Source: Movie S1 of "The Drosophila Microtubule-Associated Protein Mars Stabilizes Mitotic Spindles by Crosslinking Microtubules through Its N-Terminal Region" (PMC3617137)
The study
The authors study what Mars, a protein needed for early Drosophila development, does in mitosis. They express full-length Mars or either half of it (N-terminal, amino acids 1-430; C-terminal, amino acids 431-921) as GFP fusions in embryos, and test the same parts as purified proteins with microtubules in the test tube.

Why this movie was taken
It is part of the basic description of the N-terminal half. A living transgenic embryo expressing GFP-N-Mars is filmed by confocal microscopy at the syncytial blastoderm stage, when many nuclei share one cytoplasm and go through rapid division cycles. Single panel, one channel: green is GFP-N-Mars. There is no separate marker for DNA, microtubules or centrosomes. The transgene is a UAS construct; the GAL4 driver for this movie is not stated. The file has 60 frames; frame interval, total time and scale are not given, and no clock or scale bar is visible in the first and last frames.

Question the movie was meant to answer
Where is GFP-N-Mars in the living embryo, and does its location change over time?

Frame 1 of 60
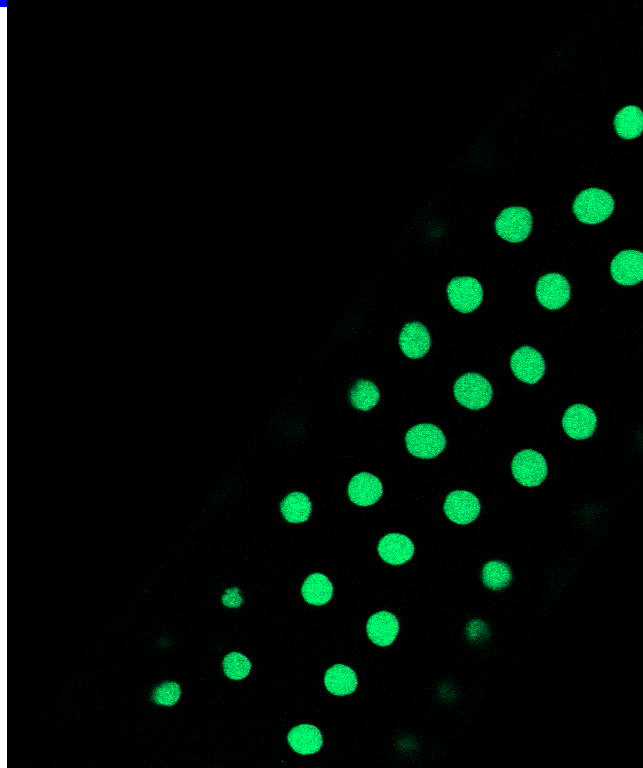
The embryo is a syncytium: its nuclei lie beneath the surface in one shared cytoplasm and, in other work, cycle between S phase and mitosis within minutes, without gap phases or cytokinesis. Each division needs a spindle, and Drosophila spindles at this stage form while the nuclear envelope remains partly in place, opening mainly near the poles. Mars is related to vertebrate HURP, a spindle protein that stabilises microtubules near chromosomes. The movie asks where its N-terminal half goes by itself, and whether that changes as the cycle turns.

Here the nuclei are holding GFP-N-Mars inside them. Each is a smooth, rounded, almost evenly filled body, while the surrounding cytoplasm is nearly dark, so the fragment is strongly concentrated behind what must be an intact envelope. Active import is the likely cause, possibly helped by retention inside. The even fill suggests protein spread through the nucleoplasm, though without a DNA marker chromatin binding cannot be excluded. No spindles or centrosomal spots are visible, which fits interphase or, at latest, early prophase. The nuclei look alike across the field, as expected of near-synchronous cycling; the small, faint ones at the margins are probably cut off-centre where the embryo curves away. Their wide spacing suggests an early blastoderm cycle.

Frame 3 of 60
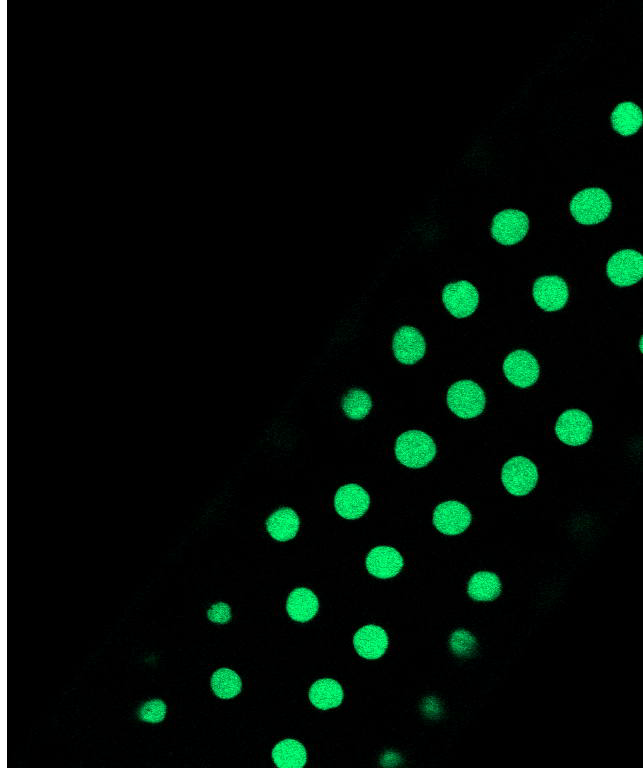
The nuclei remain in interphase, or at latest early prophase, with GFP-N-Mars still concentrated inside them. The fill stays even, the edges smooth and the cytoplasm nearly dark, so the envelopes are still holding the fragment in, and no spindle or centrosomal signal has appeared. Many nuclei look a few per cent wider. That could be continued import and swelling, as in other syncytial embryos during interphase, but a small focus change could do the same, since nuclei at one margin brighten while one at the opposite side dims.

The nuclei also shift together toward one end of the visible region, those nearer that end moving furthest, so the array stretches slightly. A rigid slide of the embryo would move them all equally; the gradient suggests that the shared cortical cytoplasm is flowing and carrying the nuclei, although some tilt or roll of the embryo may contribute.

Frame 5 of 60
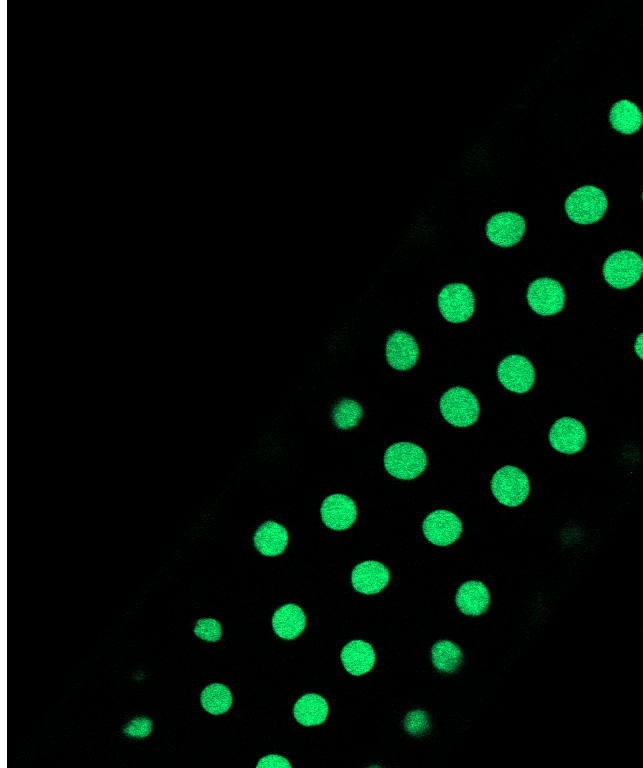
The nuclei are still in interphase, or at latest early prophase. GFP-N-Mars remains evenly spread inside smooth outlines, the cytoplasm stays nearly dark, and no spindle or centrosomal signal has appeared, so the envelopes still separate the fragment from the cytoplasm.

Many central nuclei widen slightly again. A second small gain in the same direction makes real interphase swelling more likely, while the fill in several looks a little fainter. Nuclear volume may be growing faster than the fragment is imported, but bleaching or a focus shift could also dim it. Focus or tilt is certainly contributing at the margins, where nuclei on one flank brighten and some on the other fade or shrink.

The nuclei keep moving toward the same end, and those at the opposite end hardly move, so the array goes on stretching. This steady gradient fits continued cortical flow carrying the nuclei, with slight embryo roll probably added to it.

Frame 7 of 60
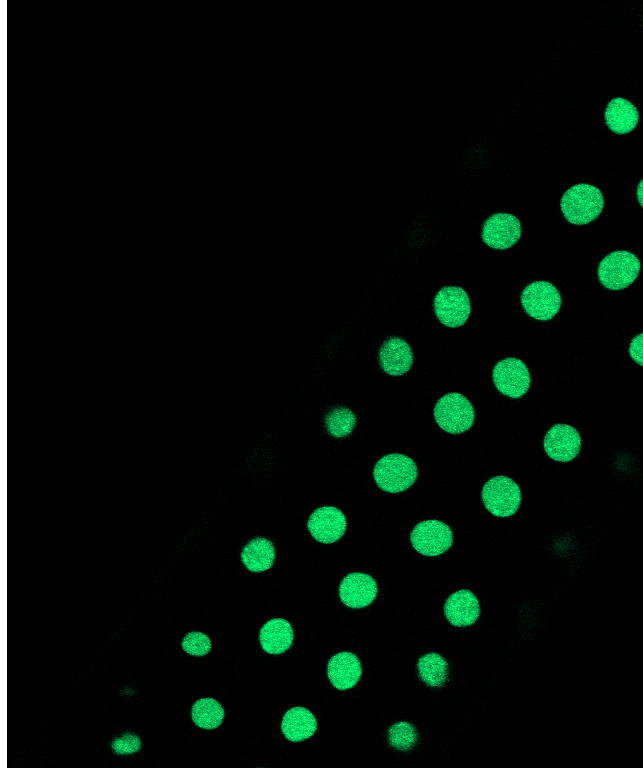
The nuclei stay in interphase, or at latest early prophase. GFP-N-Mars still fills them almost evenly inside smooth edges and the cytoplasm is nearly dark, so the envelopes still confine it. No spindle or centrosomal signal appears.

Most nuclei widen again by about 3%, continuing the earlier trend and supporting slow interphase swelling. Their fill is slightly fainter and grainier, which fits dilution as volume grows, but bleaching or noise could explain it, so I would not read it as chromatin condensing.

Cortical movement also continues, and its pattern is clearer: speed falls off evenly from the leading nuclei to the trailing ones, which move about a fifth as fast, so the whole array stretches rather than one part of it. A smooth gradient is what a continuous flow in the shared cortex would give. All nuclei also shift slightly sideways, toward the flank where some nuclei fade, while some on the opposite flank brighten. That coupling suggests roll or sideways flow over the curved surface, added to lengthwise flow.

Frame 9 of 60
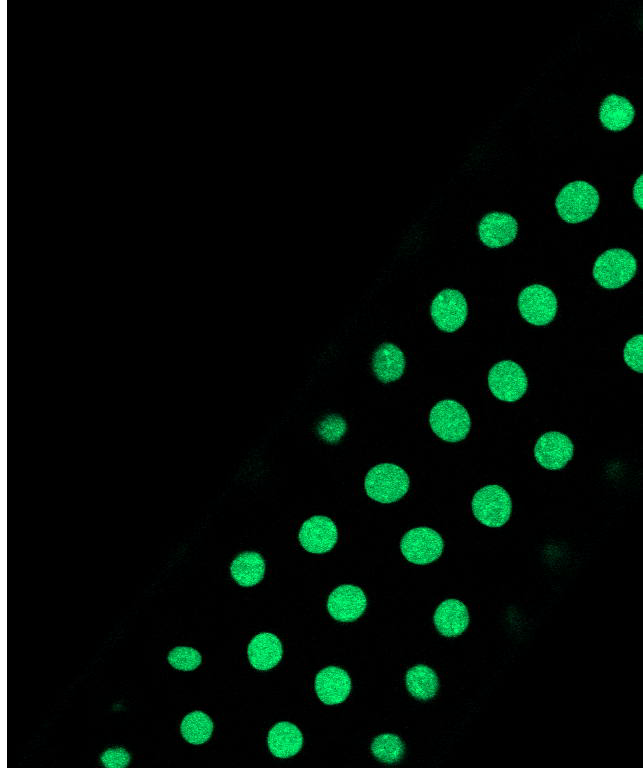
The nuclei remain in interphase, or at latest early prophase, and still confine GFP-N-Mars: their edges are smooth, the cytoplasm is nearly dark, and no spindle or centrosomal signal appears. Swelling goes on at almost the same pace: nearly every nucleus in focus gains another 2–4% in width, bringing the typical total to about 12% since the first frame. A few nuclei, mainly near the flanks, show brighter specks. These could be local enrichment of the fragment, but such small specks are hard to separate from noise, and an off-centre cut makes the fill look grainier.

The cortex keeps carrying the nuclei along. The leading group travels four to five times farther than the trailing group, with speed grading smoothly between them, and the whole array also creeps toward one flank. Nuclei on that flank fade while some on the other brighten, again fitting embryo roll or flow over the curved surface. These flank brightness changes therefore probably reflect depth, not protein gained or lost.

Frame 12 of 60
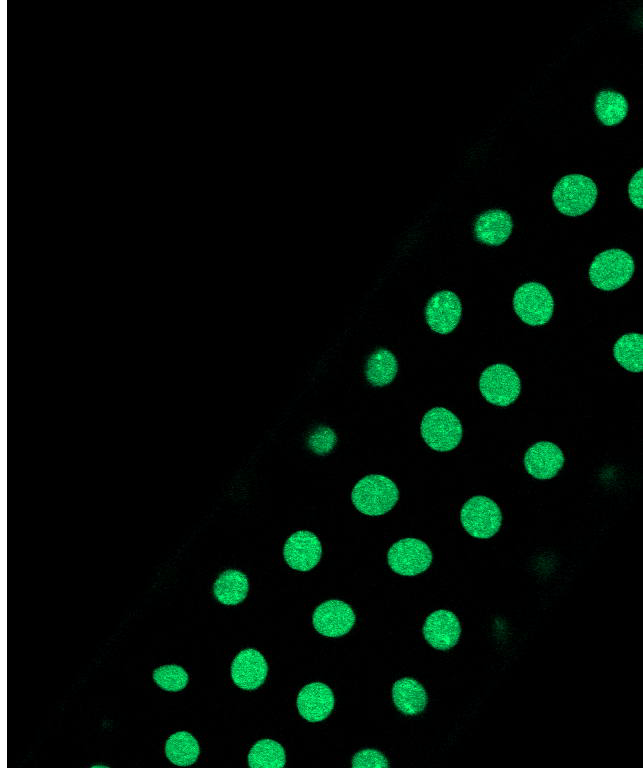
The nuclei remain in interphase, or at latest early prophase, and their intact envelopes still hold GFP-N-Mars. Most widen by another 2–3% while their fill fades slightly. Taken as rounded bodies, they have gained volume faster than they have dimmed, so the fragment in each has probably risen by about a third since the first frame: net import continues, and the fading is mainly dilution, with any bleaching or focus change added to it.

Brighter patches now recur in the same parts of some flank nuclei from frame to frame, which makes pure noise less likely. The fragment may be locally enriched on chromatin or in a nuclear subdomain. In other work, heterochromatin in these nuclei clusters toward the embryo surface (PMC11217351). Flank nuclei are probably cut nearer that side, so a link is possible, but it is a guess without a DNA marker.

The leading nuclei slow slightly, while the most trailing ones have almost stopped. The array is therefore still being drawn apart along the embryo, which a rigid slide cannot explain; cortical flow, probably with some roll, remains the best reading.

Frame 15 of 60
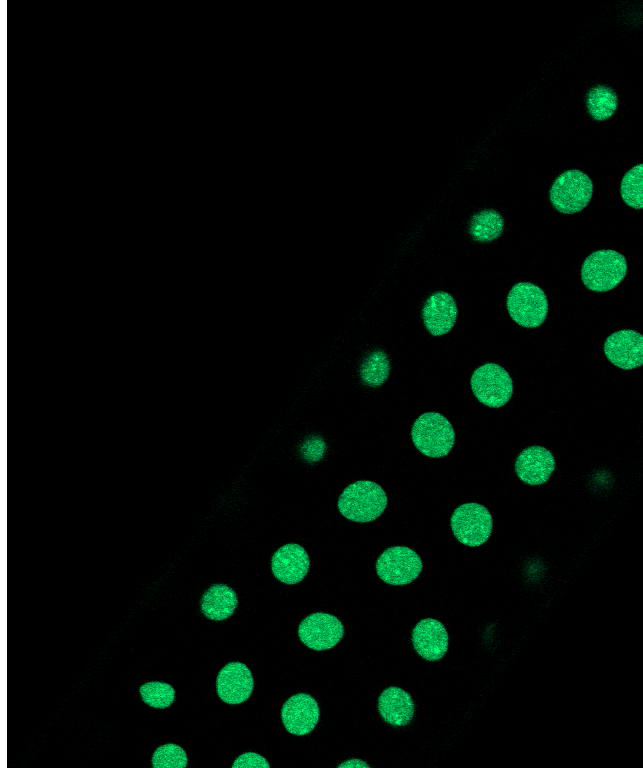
The nuclei are still in interphase or at most early prophase, but GFP-N-Mars is becoming less even inside them. Brighter foci, earlier confined mainly to flank nuclei, now appear in more interior ones, and some keep their place inside the nucleus across successive frames. The fragment is therefore probably enriched in real subnuclear regions, which weakens the earlier reading that interior grain was just dilution or noise. Chromatin binding, with early condensation starting to show, is one guess; heterochromatin coming into the optical section is another. Without a DNA marker these cannot be told apart.

The envelopes still confine the fragment: outlines are smooth, the cytoplasm is dark, and no spindle or centrosomal signal has formed. Most nuclei widen only by another 2% or so, so swelling is slowing.

The array keeps stretching, but more slowly, and all nuclei also drift toward one flank, where edge nuclei shrink and fade. This fits cortical flow that is dying down, plus roll carrying them around the curved surface.

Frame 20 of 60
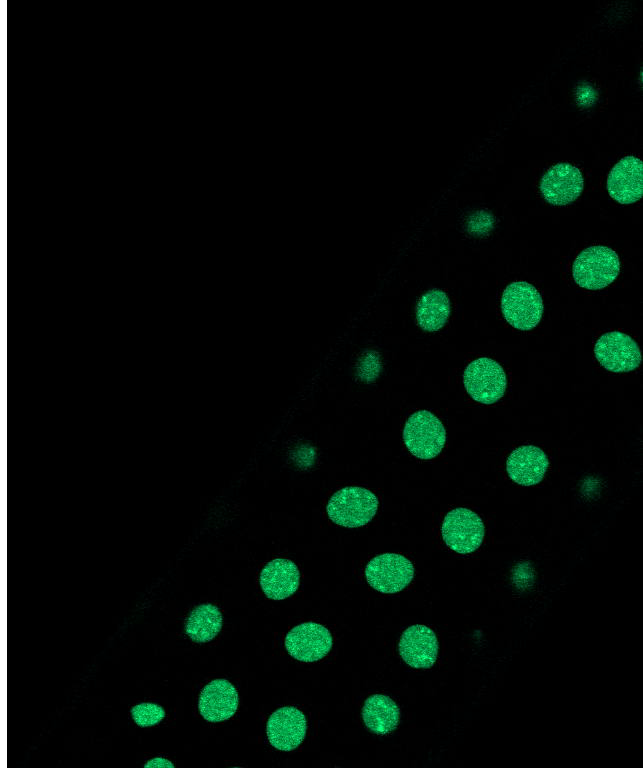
The nuclei are still in interphase or at most early prophase, but GFP-N-Mars is becoming patchier inside them. Several compact foci now stand out in nearly every well-focused nucleus, many close to the nuclear edge, and they sharpen gradually while the fill between them grows fainter. The fragment may be shifting from a diffuse pool onto chromatin that is beginning to condense, or collecting in heterochromatin as it forms or compacts.

The spread of the change weakens the optical-section explanation. Roll should affect the two flanks oppositely, yet foci appear right across the array. A small overall focus change remains possible, although most central nuclei have not shrunk and still widen by a few per cent.

The envelopes still hold the fragment in: outlines are smooth, the cytoplasm is dark, and no spindle or centrosomal signal appears. The two ends of the array move apart ever more slowly and have almost stopped by the end, so the interphase stretch is finishing before mitosis is visible.

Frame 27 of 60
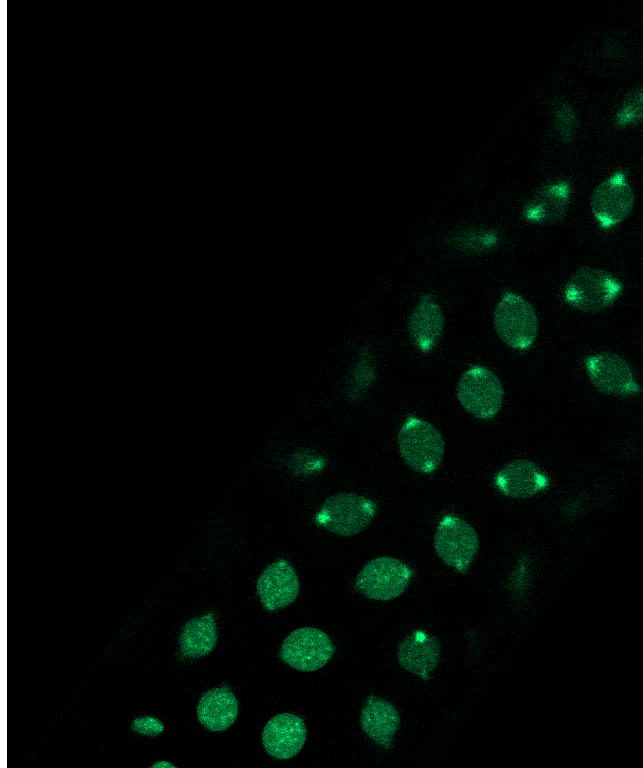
The nuclei have entered mitosis, and GFP-N-Mars is moving from the nucleoplasm to the forming spindle poles. In the most advanced nuclei the foci fade, the outline draws out to two opposite points, and bright caps appear there while the interior dims. This order fits envelopes opening near the centrosomes, letting the fragment reach polar microtubules or centrosomal material; wedges reaching inward from some caps suggest young spindle fibres. Some fragment does escape: the cytoplasm brightens as the nuclei fade, first around the early-entering nuclei. Much of the remaining pool still stays bounded by the nuclear outline, as expected of a semi-closed mitosis.

Entry is a wave: caps appear first at one end and spread along the embryo, while nuclei at the other end stay filled and barely pointed. In other work, such waves have been put down to Cdk1 activation spreading through shared cytoplasm, or to mechanical coupling between nuclei (PMC3813724). Flank nuclei often look ahead of central neighbours, perhaps because their poles lie in the optical section. The early-entering end of the array also begins to move back toward the late one.

The foci's loss argues against steady accumulation on condensing chromatin, which I suggested earlier.

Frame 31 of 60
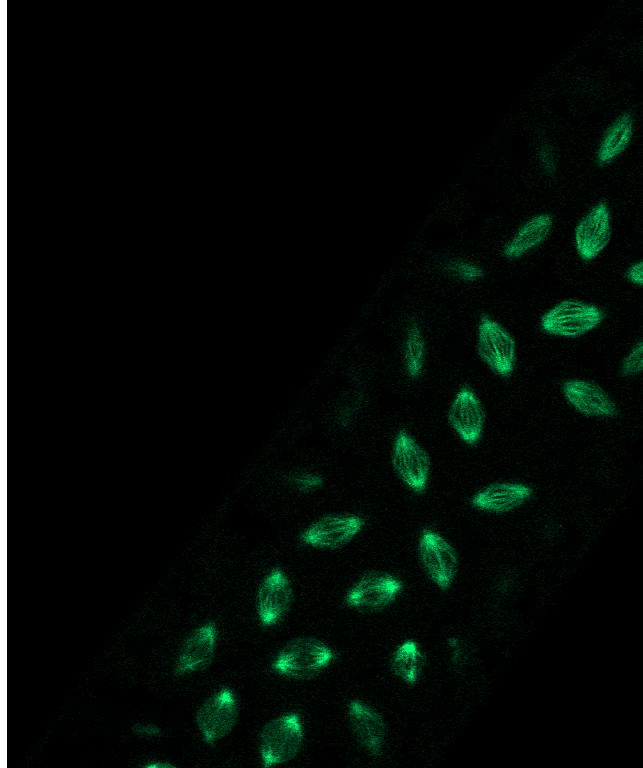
The nuclei are turning into spindles, and GFP-N-Mars is moving from the nucleoplasm onto what must be spindle microtubules. In each well-focused nucleus the polar caps grow inward as wedges, distinct fibres then bridge the interior, and the diffuse fill drops as the rounded outline narrows to a spindle. That continuity favours polar microtubules over centrosomal material alone as the caps' target. The N-terminal half therefore localises to spindles without its C-terminal half, though endogenous Mars could help. The fibres probably include kinetochore bundles. Signal concentrates inside the spindle and no asters stand out, so the fragment may prefer spindle microtubules or simply be retained by the spindle envelope.

The mitotic wave continues: leading nuclei have reached a prometaphase- or metaphase-like state, while the last still have caps around filled interiors.

The array now shortens in earnest: early-entering nuclei move back toward the late ones, which move only about a third as fast. In other work, nuclei shift collectively along the embryo after the onset of metaphase (PMC3813724); the force here is not visible, and contractility or yolk flow are guesses.

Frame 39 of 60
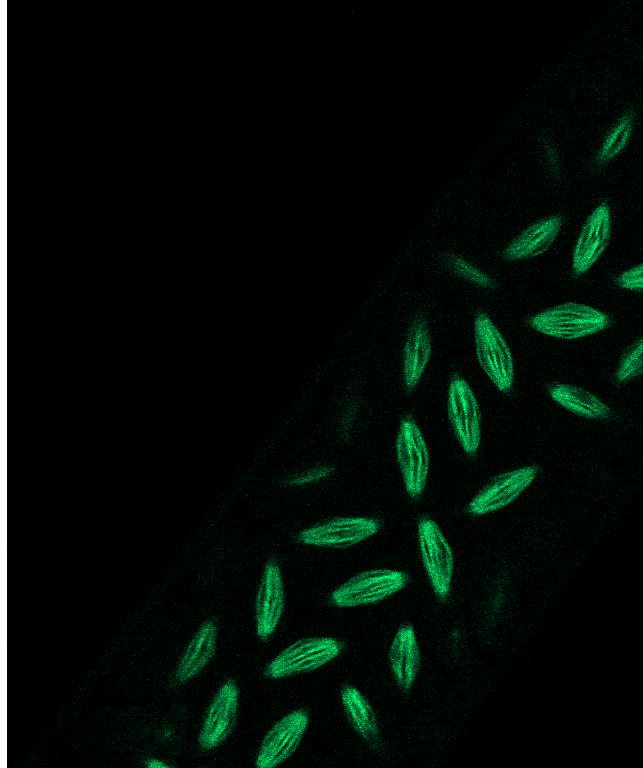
The nuclei have finished building their spindles and are settling into a metaphase-like state, with GFP-N-Mars redistributed along nearly the whole spindle. Well-focused spindles lengthen by roughly a third and narrow, fastest early in the interval and then levelling off. That slowing suggests that microtubule growth and outward sliding, known from other work to lengthen these spindles, are nearing balance with opposing forces.

The polar caps lose their prominence and the fragment now marks discrete lengthwise bundles, probably kinetochore and interpolar fibres. It shows no strong equatorial band, and the tips are dim without clear asters. Persistent capture by centrosomes is therefore unlikely; the early caps probably marked where microtubules first became accessible and dense. Dark gaps between fibres may hold chromosomes, but early anaphase cannot be excluded without a DNA marker.

The late-entering nuclei have caught up, so the wave is hard to see now. Cortical movement has nearly stopped, and most remaining displacement of the poles comes from spindle lengthening and slight rotation.

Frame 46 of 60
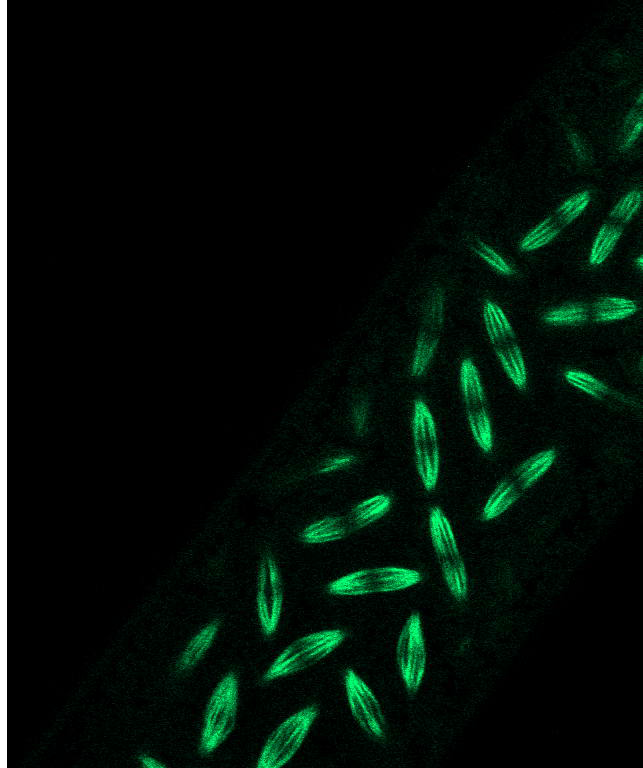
The spindles are starting anaphase, and GFP-N-Mars is clearing from their equators while staying on the half-spindles. After a quiet metaphase-like phase, spindles toward one end narrow, lengthen by roughly 10–20% and open a dim central band that widens, mainly over the last two or three frames. The late onset makes early anaphase at the previous note unlikely. Sister chromatids are probably separating as the fragment stays with kinetochore fibres and leaves, or never loads onto, the overlapping midzone microtubules; without a DNA marker this is inferred. The cytoplasm around the advanced spindles also brightens while that around the lagging ones does not, so some fragment is already coming off. The bundles look brighter too, but most of that arrives in one step with every spindle, the cytoplasm and the embryo's edge, so it is a detector change, not tighter binding.

A wave shows again: spindles at the opposite end still lack a clear gap, so anaphase probably spreads along the embryo as mitotic entry did. Cortical stretching also resumes, the advanced spindles moving away from the lagging ones, which supports cell-cycle-linked flow.

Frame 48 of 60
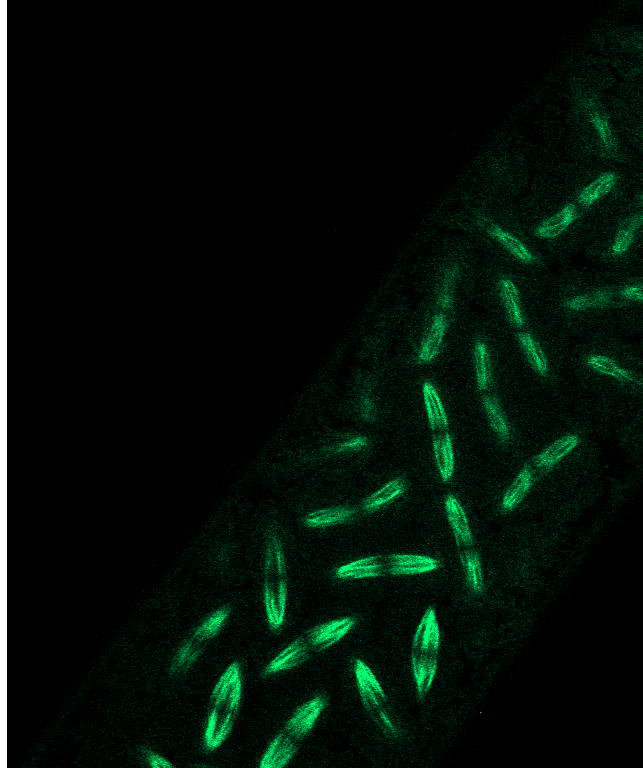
Spindles toward the leading end are progressing through anaphase, and GFP-N-Mars is now leaving them for the cytoplasm. They lengthen by roughly another 7–15% as they narrow, which fits anaphase sliding of interpolar microtubules, and the equatorial gap sharpens into a clean break between two half-spindles. Several kink there, as if the halves were joined only by a flexible midzone.

The gap stays narrow while the half-spindles remain long. Kinetochore fibres alone would be expected to shorten as chromatids move poleward, so my earlier emphasis on them was too strong: the fragment probably also marks interpolar microtubules outside the overlap.

The advanced spindles clearly dim and their ends become blunter, while the cytoplasm around them grows brighter, more than around the trailing spindles. The loss is therefore mostly release rather than bleaching or depth. Falling Cdk1 activity may free the fragment, or the microtubules may be thinning; neither is shown. Later spindles stay bright, although some are now lengthening and opening gaps, so the anaphase wave is spreading and dimming follows local mitotic stage. Cortical stretching continues.

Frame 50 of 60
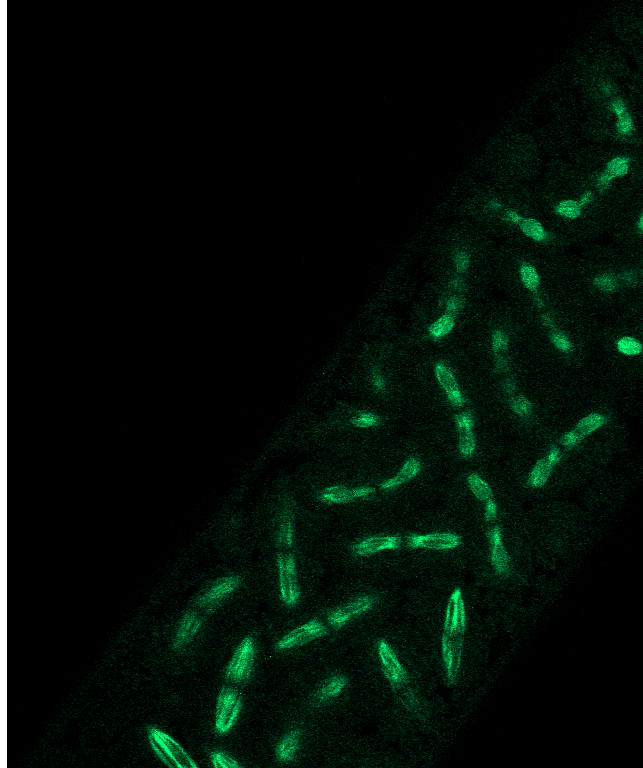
Spindles at the leading end are passing into telophase, and GFP-N-Mars is gathering in what are probably the reforming daughter nuclei. Two frames ago each was a pair of fibrous rods; now compact, evenly filled bodies cap both ends, appearing mostly in the last frame. Renewed import behind a resealing envelope fits best, though chromatin binding could contribute. This supports the earlier idea that the fragment is released from microtubules as Cdk1 falls, and now gives it a destination.

Beaded remnants still link the daughters, with a dark break at the middle, so the fragment lingers on interpolar microtubules flanking the overlap. Length has nearly levelled off here, suggesting that sliding is ending.

Mid-array spindles show an intermediate state: pinched waists and hollow, widening ends, where fibres probably splay around chromatids. Trailing spindles are only now clearing their equators, so exit follows the same wave. They also move nearly as far as the leaders, so stretching has given way to joint cortical drift.

